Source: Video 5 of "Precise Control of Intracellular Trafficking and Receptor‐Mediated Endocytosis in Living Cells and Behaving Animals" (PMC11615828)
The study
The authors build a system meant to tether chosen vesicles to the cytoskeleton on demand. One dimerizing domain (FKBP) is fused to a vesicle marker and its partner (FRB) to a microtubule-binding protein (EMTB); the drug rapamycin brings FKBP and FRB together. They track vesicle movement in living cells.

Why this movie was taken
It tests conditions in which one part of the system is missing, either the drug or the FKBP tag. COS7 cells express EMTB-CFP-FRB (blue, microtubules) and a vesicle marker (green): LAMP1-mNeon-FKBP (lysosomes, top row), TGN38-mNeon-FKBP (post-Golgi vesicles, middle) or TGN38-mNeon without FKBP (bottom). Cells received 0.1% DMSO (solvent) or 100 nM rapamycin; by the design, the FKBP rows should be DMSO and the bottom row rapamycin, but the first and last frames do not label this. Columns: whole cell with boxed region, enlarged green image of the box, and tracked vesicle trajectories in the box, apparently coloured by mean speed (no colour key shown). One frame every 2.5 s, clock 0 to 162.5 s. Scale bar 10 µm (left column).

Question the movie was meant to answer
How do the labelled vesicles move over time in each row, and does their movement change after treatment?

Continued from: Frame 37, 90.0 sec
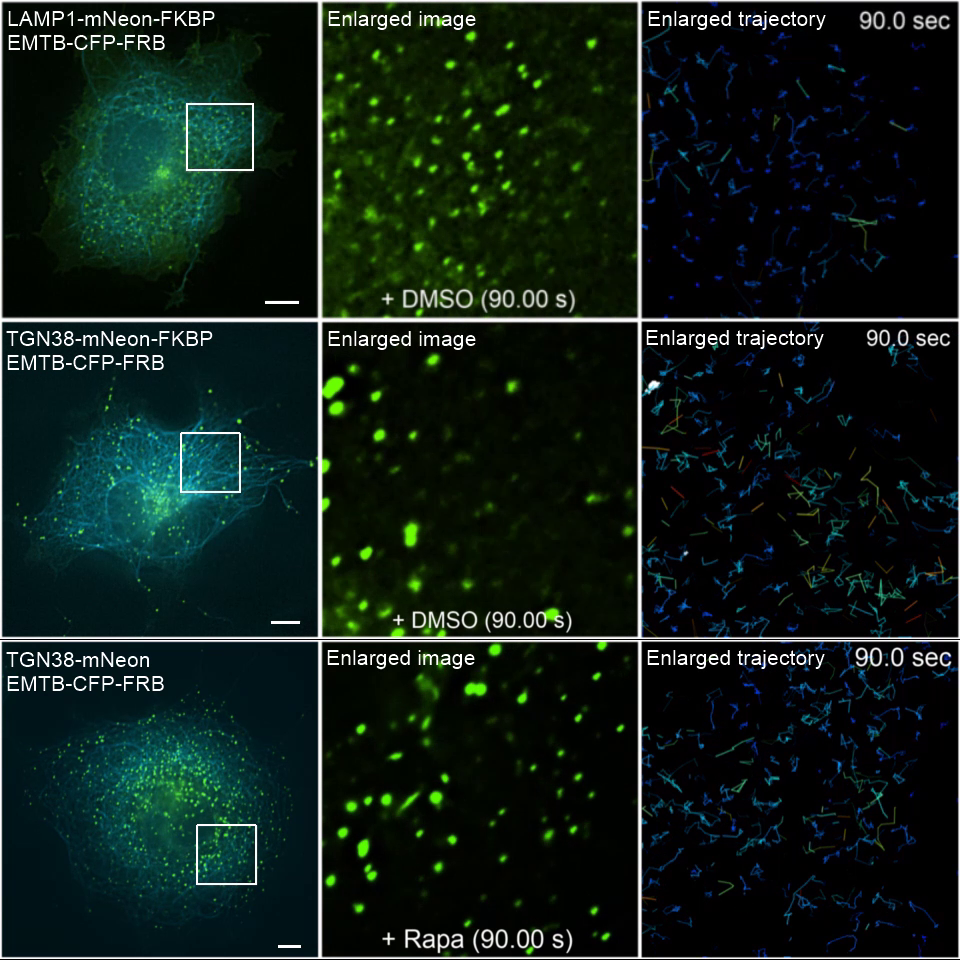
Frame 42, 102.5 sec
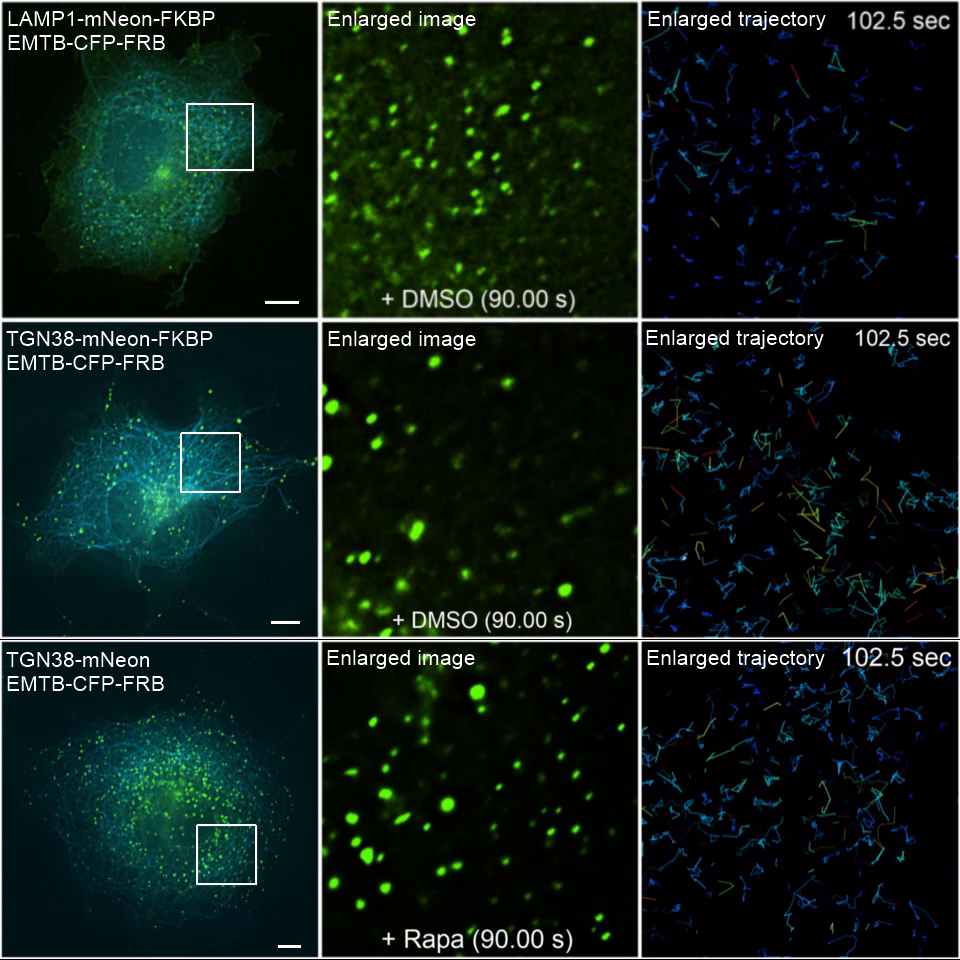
In the first 12.5 s after addition, vesicles keep moving in all three cells, so neither DMSO nor rapamycin without a vesicle tag causes a prompt arrest. New fast track segments appear among the LAMP1 organelles after DMSO and a few longer ones in the untagged cell after rapamycin, alongside many short displacements. This agrees with the two-part requirement, but slow drug entry could still hide a later effect.

In the untagged cell, the long-lived touching pair swivels until 95 s, then becomes one larger round body from 97.5 to 102.5 s. Three consecutive round frames make fusion plausible, although vertical stacking remains possible. The neighbouring pair that joined before rapamycin is still a single body, so such mergers do not need the drug. Nearby, the rod shortens from about 2 to 1.4 µm, perhaps a tubule retracting or tilting out of focus.

In the TGN38-FKBP cell, one large vesicle drifts about 2 µm over the interval, too slowly for a sustained run. The tumbling pair stays two-lobed to 100 s, then tilts and looks more compact.

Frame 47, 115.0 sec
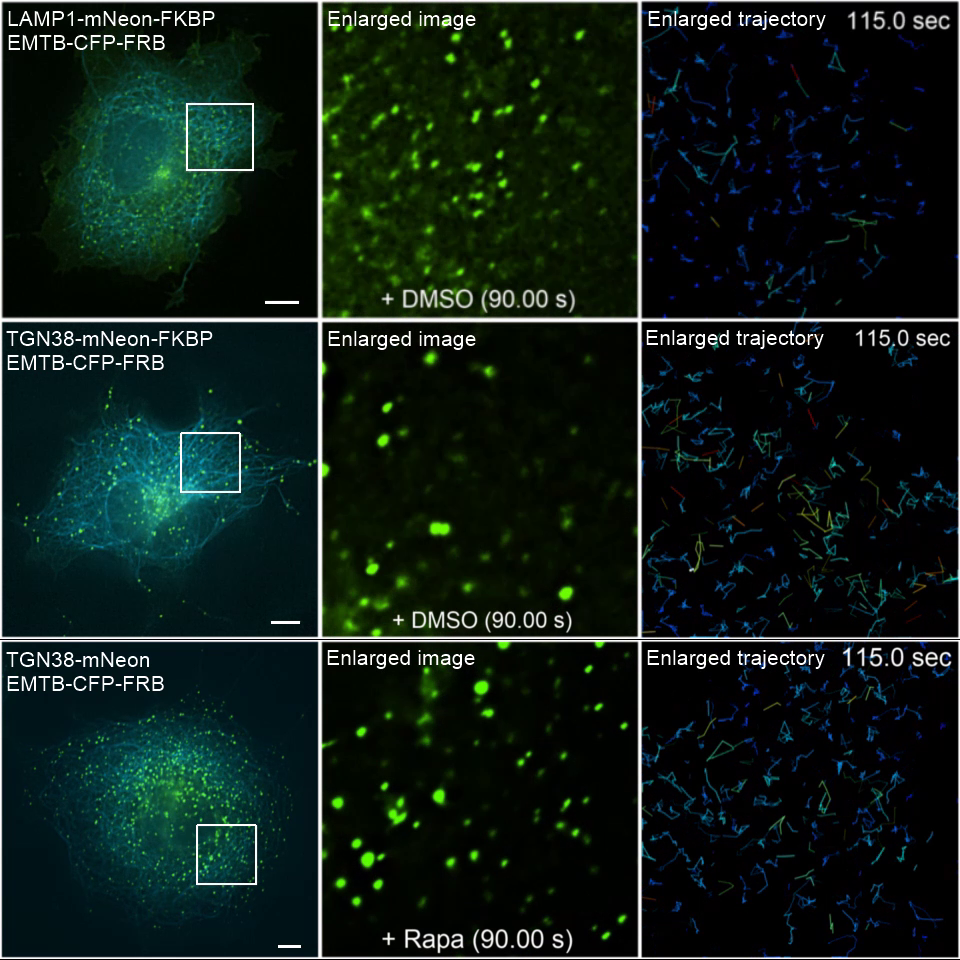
Vesicle transport persists 25 s after addition, so neither DMSO nor rapamycin without the vesicle's FKBP tag has immobilized the cargo. In the untagged cell, rapamycin is followed by a new track with fast segments that double back, consistent with motor-driven reversals, though some links could be mistaken. Slow drug action therefore becomes a weaker explanation for continued movement, but is not excluded.

In the TGN38-FKBP cell, the tumbling pair swings from a steep tilt through upright to lying flat, a turn of over 90°, while drifting roughly 1.5 µm. It ends clearly two-lobed, so its earlier compact look was again overlap. Two other vesicles there touch at 112.5 s and are apart again by 115 s, another brief contact without fusion.

The rounded former pair in the untagged cell stays essentially single, strengthening fusion somewhat. Nearby, the rod is short and curved among several puncta that have gathered around it, so the structure persists while its neighbours rearrange.

LAMP1 organelles mostly jiggle, with a few fast segments at one edge.

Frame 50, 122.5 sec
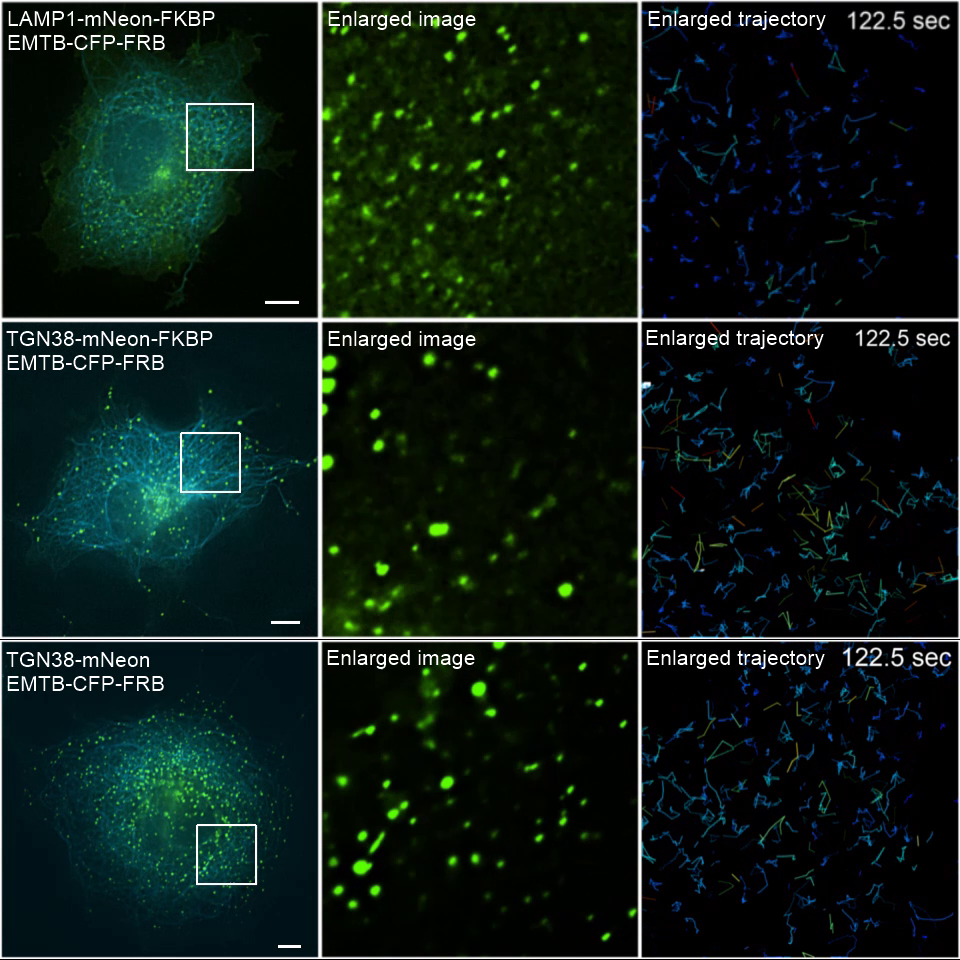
Cargo keeps moving through all three cells more than 30 s after addition, so neither half-system has produced an arrest. In the untagged cell, a new fast track segment shows that rapamycin without FKBP on the vesicle still permits brief runs, if that link is correct.

In the TGN38-FKBP cell, several large vesicles enter the tracked region along its side by 120 s, and two of them close from about 2 to 1.4 µm apart by 122.5 s. Most other bright vesicles step only a fraction of a micron per frame, so this is a quiet spell for the larger cargo, much like the pauses seen before DMSO. The tumbling pair stops turning but stays elongated, perhaps briefly confined.

In the untagged cell, the clustered puncta spread into a line, and the rod lengthens again to about 2 µm between them and a large round body. A structure that shortens and re-extends fits a flexible tubule changing its tilt, or one being pulled out along a microtubule, better than lasting fragmentation.

LAMP1 organelles continue to jiggle without an obvious change after DMSO.

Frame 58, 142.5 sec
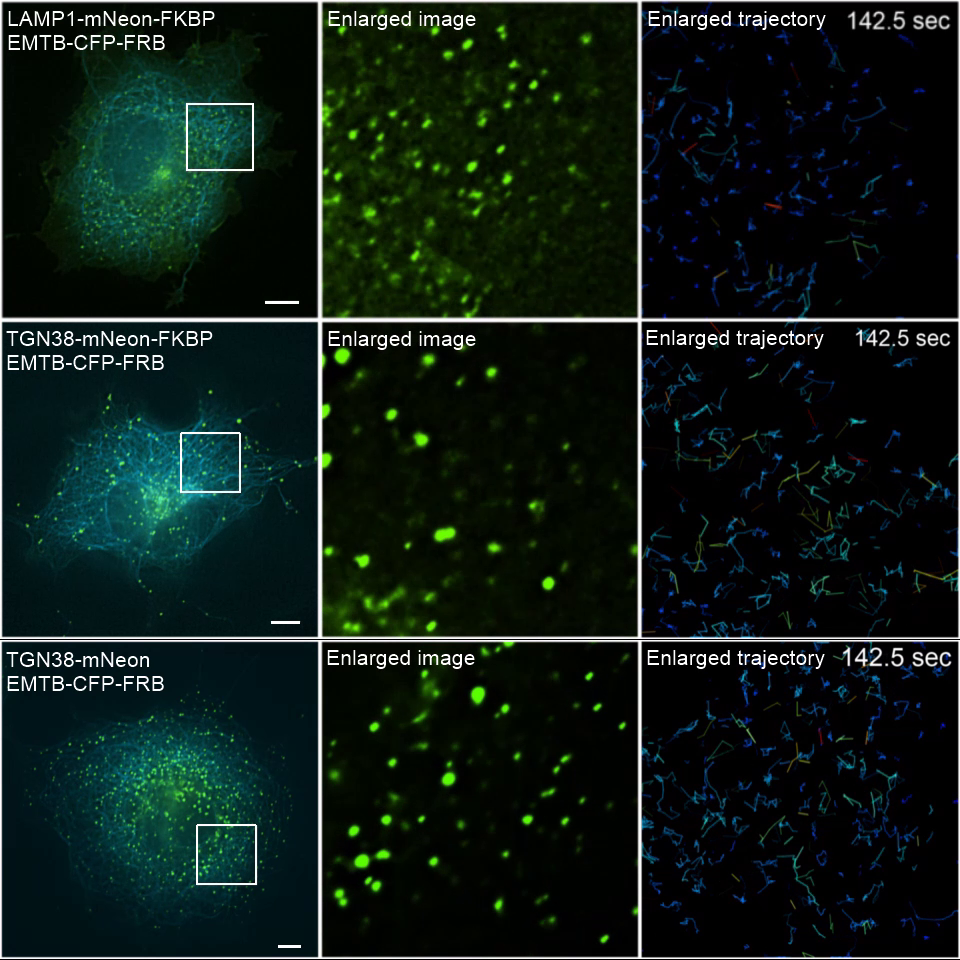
Fifty seconds after addition, motors can still carry cargo in all three cells, so neither half-system behaves like a working tether. In the LAMP1 cell, DMSO leaves most organelles jiggling, but new fast segments of about a micron appear by 140 to 142.5 s, so brief lysosomal runs persist. The untagged cell also adds fast segments under rapamycin, as expected if the drug cannot capture vesicles lacking FKBP.

In the TGN38-FKBP cell, one large vesicle stays nearly still until 132.5 s, then travels about 3 µm in 10 s, slower than the earlier bursts. That fits short motor pulls broken by pauses, and a fainter vesicle beside it may be moving with it. The tumbling pair barely turns and keeps its elongated form, probably still confined. Two edge vesicles touch at 135 s and by 142.5 s one is mostly outside the region, so they probably parted.

In the untagged cell, the rod survives. It stays upright until 135 s, then swings by more than 50° in 5 s to lie beside the large round body, bending at 140 s and looking shorter and thicker by 142.5 s. A body that swings and bends as a unit favours a flexible tubule over vesicles merely lined up.

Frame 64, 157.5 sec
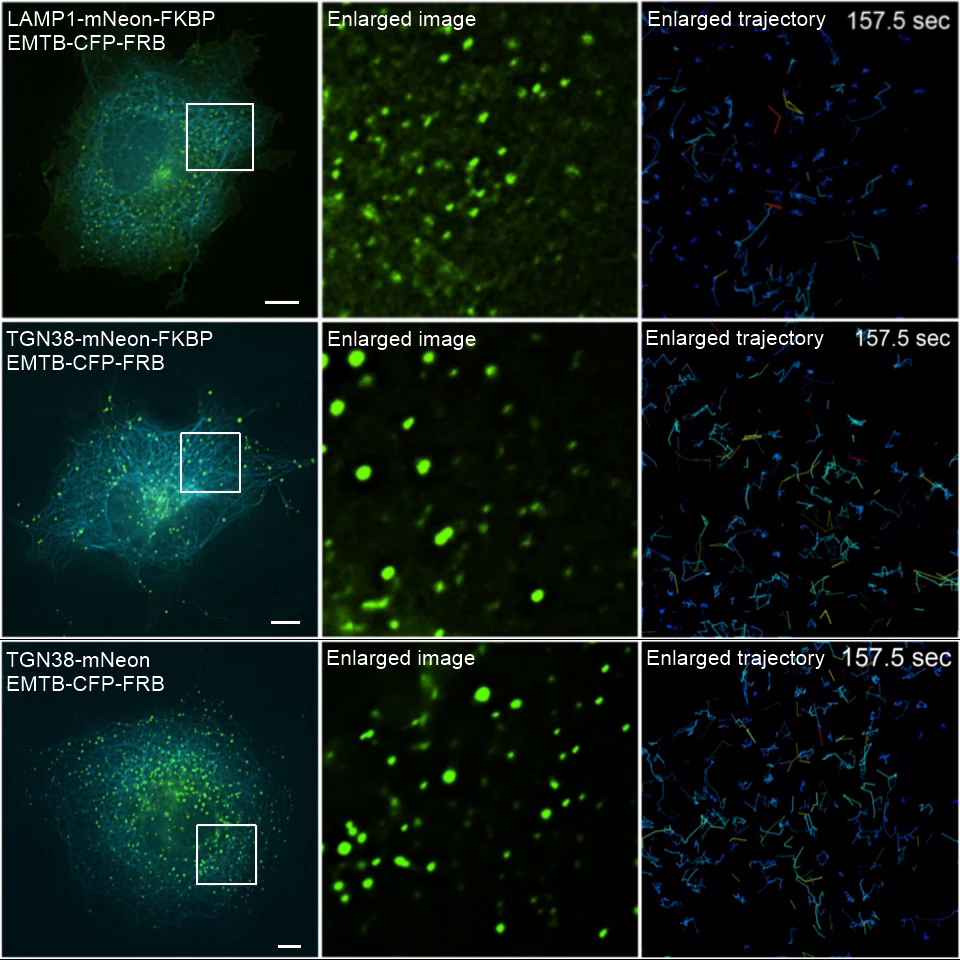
Cargo is still being carried 67.5 s after addition, so rapamycin without a vesicle tag, or FKBP without the drug, has yet to hold vesicles on microtubules. In the TGN38-FKBP cell, a large vesicle entering from the edge of the tracked region covers about 3 µm between 152.5 and 157.5 s (roughly 0.6 µm/s), as a motor pull might. Others drift only 1 to 2 µm over the whole interval. The tumbling pair stays nearly flat to 150 s, then tilts by about 45°, so its apparent confinement was temporary. In one corner, dim puncta give way to a bright rod, either a tubule or aligned vesicles.

Under rapamycin, small untagged vesicles near a large body rearrange around it, and the shortened rod moves away from that body still in one piece, while two other large bodies barely move. Those two are the former pairs, each still single. Tagless vesicles thus also pause, so stillness alone does not show tethering.

LAMP1 organelles mostly jiggle, but new fast segments appear by 145 and 155 s, consistent with continued brief lysosomal runs in DMSO.

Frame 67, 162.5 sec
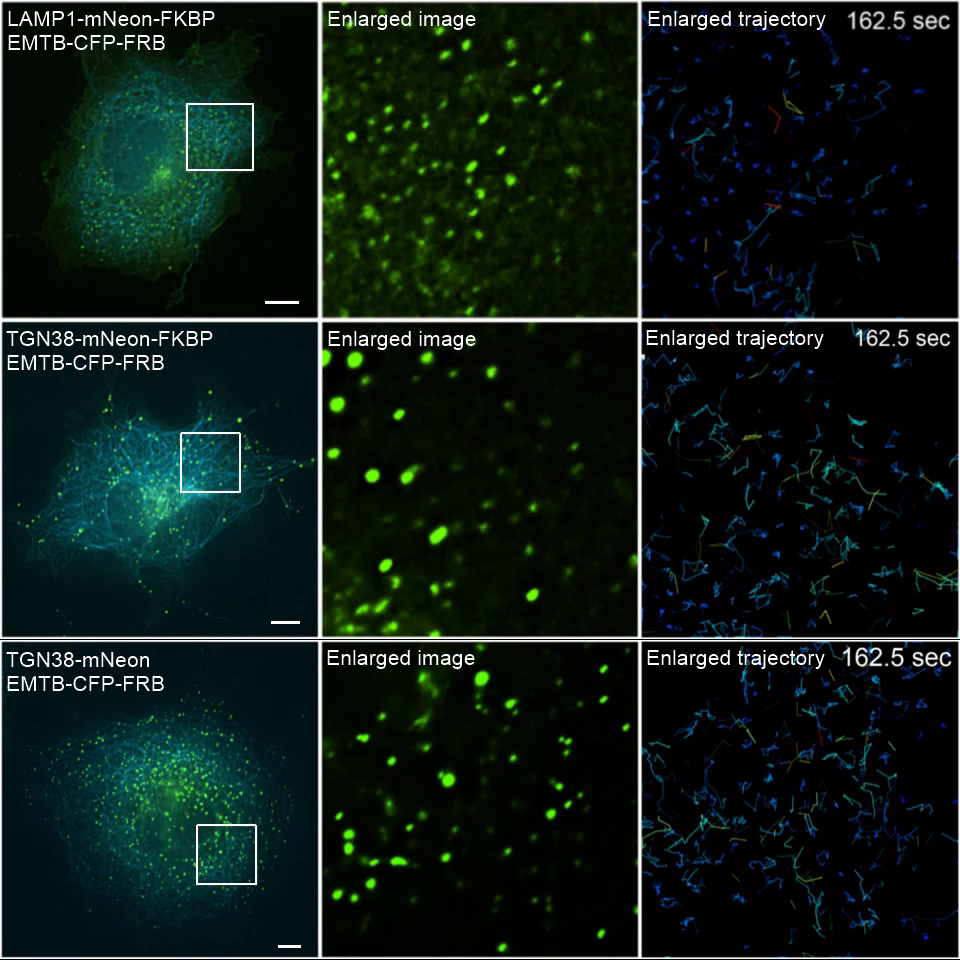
The movie ends with cargo still moving in all three cells 72.5 s after addition, so neither DMSO nor rapamycin without a vesicle tag produces a visible arrest. In the TGN38-FKBP cell, one large vesicle shifts a little over 1 µm in 5 s toward a slower neighbour, which fits a weak motor pull or drift. The tumbling pair keeps its tilt. The rod in that cell's corner splits into separate puncta, favouring aligned vesicles, although a fragmenting tubule would look similar.

Under rapamycin, one merged untagged body that had barely moved travels over 1 µm, while vesicles elsewhere rearrange and a small one meets the other merged body. Its earlier stillness was therefore a reversible pause. Most LAMP1 organelles jiggle, but one new fast segment appears.

Across the movie, pauses and short runs occur before and after treatment. Frame-to-frame movement of bright vesicles hardly changes: medians stay near 0.04 µm/s for LAMP1 and 0.08 µm/s for untagged TGN38, and slip only from about 0.09 to 0.08 µm/s for TGN38-FKBP. That is consistent with tethering needing both drug and tag. One cell per condition leaves modest slowing possible, and the complete system is not shown here for comparison.

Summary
COS7 vesicles move in short runs, presumably driven along microtubules by kinesin and dynein, broken by pauses and confined jiggling. The engineered brake should need both rapamycin and FKBP on the vesicle to attach cargo to EMTB-CFP-FRB; each cell here lacks one of these.

From 0 to 90 s, before treatment, all three cells transported cargo. Most LAMP1 organelles jiggled, with occasional runs, while TGN38 vesicles left more long, bent tracks. In the TGN38-FKBP cell, one vesicle probably ran at 1–2 µm/s between 60 and 70 s, and another at about 1.2 µm/s between 75 and 77.5 s.

After DMSO (FKBP cells) or rapamycin (untagged cell) at 90 s, movement continued to 162.5 s. New fast segments appeared under rapamycin by 115 s and among LAMP1 organelles by 140–142.5 s. A TGN38-FKBP vesicle covered about 3 µm between 152.5 and 157.5 s. The microtubule lattice kept its overall layout, and no cell showed collective arrest.

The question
The movie answers most of it. Vesicles in every row mix confined motion with brief runs, and this continues after treatment. Median frame-to-frame movement of bright vesicles stays near 0.04 µm/s for LAMP1 and 0.08 µm/s for untagged TGN38, and goes from about 0.09 to 0.08 µm/s for TGN38-FKBP. In the same paper's Video 4, where drug and tag are both present, the same measure for TGN38-FKBP falls from about 0.15 to 0.02 µm/s within a similar time, so an arrest of that kind would have been seen here. Neither DMSO with FKBP-tagged vesicles nor rapamycin without the tag therefore causes it, consistent with tethering needing both parts. Modest slowing remains possible: there is one cell per condition, tracks fade, no colour key is shown, 2.5 s sampling loses or mislinks the fastest runs, and observation ends 72.5 s after addition.

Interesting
1. Two large TGN38-FKBP vesicles tumble together throughout, reopening after each apparent merger and remaining elongated at 162.5 s. They may be tethered organelles that fail to fuse; prolonged association is fairly certain, its cause is not. Fast 3D imaging, then depletion of endosomal tethering factors, would test this.

2. Two untagged pairs do seem to fuse. One becomes a single round body at 57.5 s, before rapamycin, and stays single for 105 s. It covers about 0.95 µm² against roughly 0.6 µm² for either partner, close to what two merging spheres would give if volume were conserved. The other joins at 97.5 s and stays single for 65 s. Confidence is moderate, because the bright signal is saturated and stacking is not excluded. Since the first merger precedes the drug, rapamycin is not needed. Two-colour content mixing would detect fusion directly.

3. A thin untagged TGN38 rod about 2 µm long is visible from about 72 s, shortens, re-extends, then swings and bends within 5 s near 140 s. A flexible tubular carrier fits best (moderate confidence). Faster imaging with a microtubule channel at the same scale would show whether it is pulled along a filament.

4. LAMP1 organelles move about half as much per frame as TGN38 vesicles even before treatment. This is clear in these cells, but the LAMP1 cell in Video 4 was livelier, so cell differences or position may explain it as well as motor recruitment or organelle contacts. Imaging both markers in one cell, with motor inhibition or microtubule depolymerization, would separate these.

